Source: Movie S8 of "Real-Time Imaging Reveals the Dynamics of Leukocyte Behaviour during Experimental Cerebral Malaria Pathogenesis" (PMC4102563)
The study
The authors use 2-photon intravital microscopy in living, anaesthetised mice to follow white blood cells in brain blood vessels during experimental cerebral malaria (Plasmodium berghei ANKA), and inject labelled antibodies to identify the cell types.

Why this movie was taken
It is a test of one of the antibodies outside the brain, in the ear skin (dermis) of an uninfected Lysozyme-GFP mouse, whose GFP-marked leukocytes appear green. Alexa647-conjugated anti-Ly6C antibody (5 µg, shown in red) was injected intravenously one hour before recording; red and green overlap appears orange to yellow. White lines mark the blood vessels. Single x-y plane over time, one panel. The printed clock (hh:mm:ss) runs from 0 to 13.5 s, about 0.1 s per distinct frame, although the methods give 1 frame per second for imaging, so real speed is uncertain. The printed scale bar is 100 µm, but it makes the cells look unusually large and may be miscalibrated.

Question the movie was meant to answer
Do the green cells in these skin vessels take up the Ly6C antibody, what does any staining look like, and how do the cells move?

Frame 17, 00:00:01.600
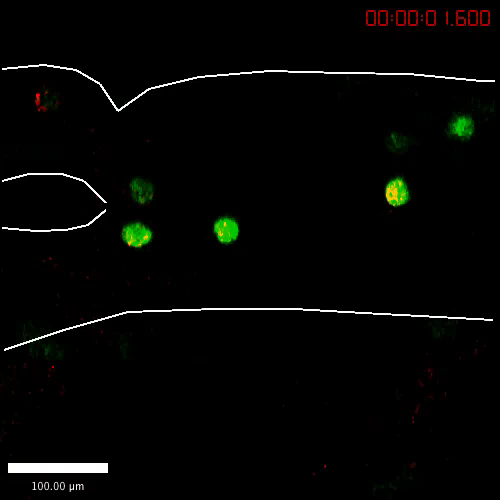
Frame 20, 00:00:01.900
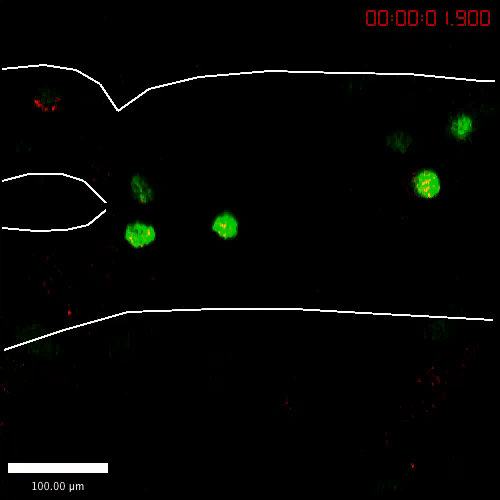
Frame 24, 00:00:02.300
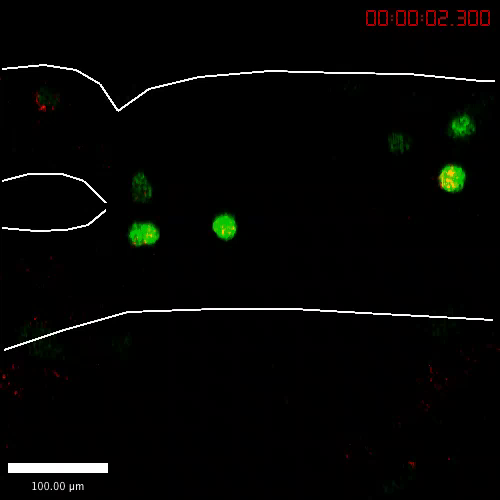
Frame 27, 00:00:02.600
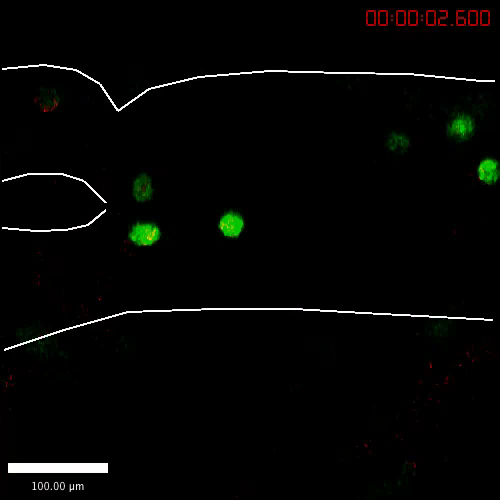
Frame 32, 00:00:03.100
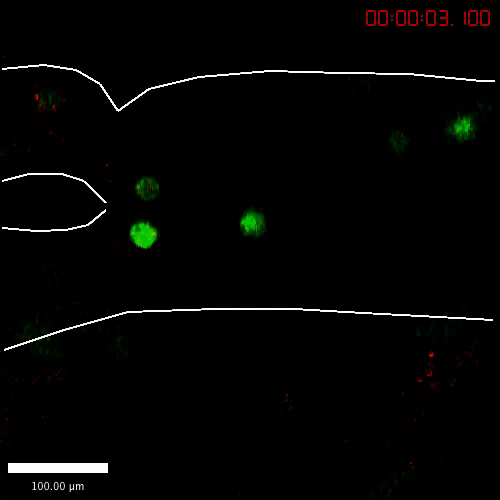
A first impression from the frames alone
Three successive rollers slow over the same short stretch of vessel, then quicken again. Seen: the leader (frames 20-24), the Ly6C-patched cell (70-74) and the Ly6C-rich cell (128-132) each take shorter average steps over nearly the same one-diameter stretch, then lengthen their steps (24-27, 74-77, 132-136). The second and third cells follow almost the same track; the leader passes about one diameter away. Known: rolling speed depends on local selectin density and wall shear. Inference: the endothelium may have a fixed high-friction patch, or the wall curves or flow slows there. The notes explained each slowing as random bond turnover in a single cell, which would not predict a shared place. Three cells, read from spaced frames, make this suggestive only.

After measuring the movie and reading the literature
Shared slow spot for rolling cells not supported
Only one of three white blood cells rolling through a skin vessel clearly slowed and then sped up in the stretch claimed, so the movie gives no evidence of a shared slow spot.

The decisive tests came out against the claim or could not be run. Position-matched speed is null for a shared dip; selectin labelling, flow mapping and more cells are not available, and no other movie opened could repeat the test.

White blood cells rolling along a vessel wall make and break adhesive bonds, so their speed is irregular. The first reader saw three cells in turn slow over the same short stretch of a skin vessel and then quicken, and proposed a sticky patch or a local change in wall or flow.

The movie is 136 frames shown twice, with three cells crossing the stretch in focus. I tracked each in every frame, allowing for the field edge. The pattern is clear in 1 of 3. The leader goes from 10.4 to 6.3 to 12.8 px per frame. The third cell goes from 8.3 to 5.3 and recovers only to 6.5. The second slows from 5.0 to 3.9 just when it should quicken, rises to 5.8 for three frames, and then nearly stops at the field edge. Its trailing edge, which the border cannot cut, shows the same.

The marked slowings lie elsewhere. The leader slows most at x 374-386, where the other two move at about 10 and 15 px per frame. The second nearly stops at x 207, 225, 313 and 493; no other cell nearly stops at those it crosses.

Some measurements favour the claim. In one 30 px zone all three cells are slower than in its flanks (0.65, 0.92, 0.85), and the second and third share a broad decline. But 20 px zones disagree in sign, and the leader runs fast where the others are slowest. A scan for the best shared dip gives p=0.48-0.64 against shifted tracks. The same scan detects a planted common slowing to half speed (0 of 3000 shuffles) and is borderline or better at 0.6 (p=0.02-0.07). A strong shared brake is therefore unlikely; a weaker one is not excluded.

The paper uses this vessel only to check the antibody (Fig. 3E). Its brain monocyte velocities are also irregular, plotted against time only (Fig. S5); its track figure gives no speed along the vessel (Fig. S6). The nearest paper opened shows that uneven adhesion on a cell itself can make rolling uneven on a uniform surface (PMC5349612).

What is seen is irregular rolling without evidence of a shared slow spot, in three cells of one vessel. Its cause is untested, and nothing new remains.

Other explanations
1) Fixed sticky patch of endothelium (about 5%). The tests it needs, selectin or junction labelling and more cells, cannot be run here. For: A dips at x 433-443; all three ratios below 1 at x 430-460. Against: B only 0.92; 20 px zones disagree in sign; null scan; lateral paths differ (y about 182, 202, 216 near x 440).
2) Broad flow or wall-shape effect (about 8%). Needs bead or red-cell flow, absent here. For: B and C both peak at x 340-375 and fall to about 4-8 px/frame by x 450-480. Against: A reaches 15.5 px/frame at x 464-479.
3) Tissue movement, drift or splice (about 2%). Against: stationary bright cells moved 2 px or less in the claimed windows, except the upstream cell, which shifted 4 px in frames 20-24 while the one beside the zone moved 0.3 px; no splice within the 136 frames was apparent.
4) Cell-own adhesive patches: known in vitro (PMC5349612); part of the best explanation but untested. In B, path between stops is 28, 92 and 184 px against a circumference of about 74 px, so no clean match.

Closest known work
Nearest opened: PMC5349612 (by keyword). Same: single rolling cells vary in speed. Different: HL-60 cells in vitro, uniform coating, rotation tracked; the unevenness lies on the cell.
PMC4007766 (opened by keyword): stop-start neutrophil movement in venules, but crawling, not rolling.
PMC4102563 (source, opened): spiky rolling velocities of brain monocytes against time.
PMC8437435 (abstract only): junctional hotspots for exit, not rolling speed.
From memory, not found in search 23: Damiano and colleagues 1996 on velocity variation in venules; a lead only.
Left as new: nothing; a shared slow place, the only possible novelty, is not supported.

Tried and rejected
Shared slow place: correlation p 0.66-0.83 and trough p 0.81-0.96 at four bin widths; the trough test is insensitive (planted 0.2 gave p=0.06), so I rely on the scan. The best shared zone moves from x 375 (20-25 px) to x 425 (30 px), and 2-4 zone positions had all three ratios below 1, no sign of one place. Edge truncation as the cause of B's stall rejected by its trailing edge. Second pass rejected as extra data. S7 comparison rejected for too few pairs. Stops spaced by cell circumference rejected. My earlier draft compared zones of different widths; corrected above.

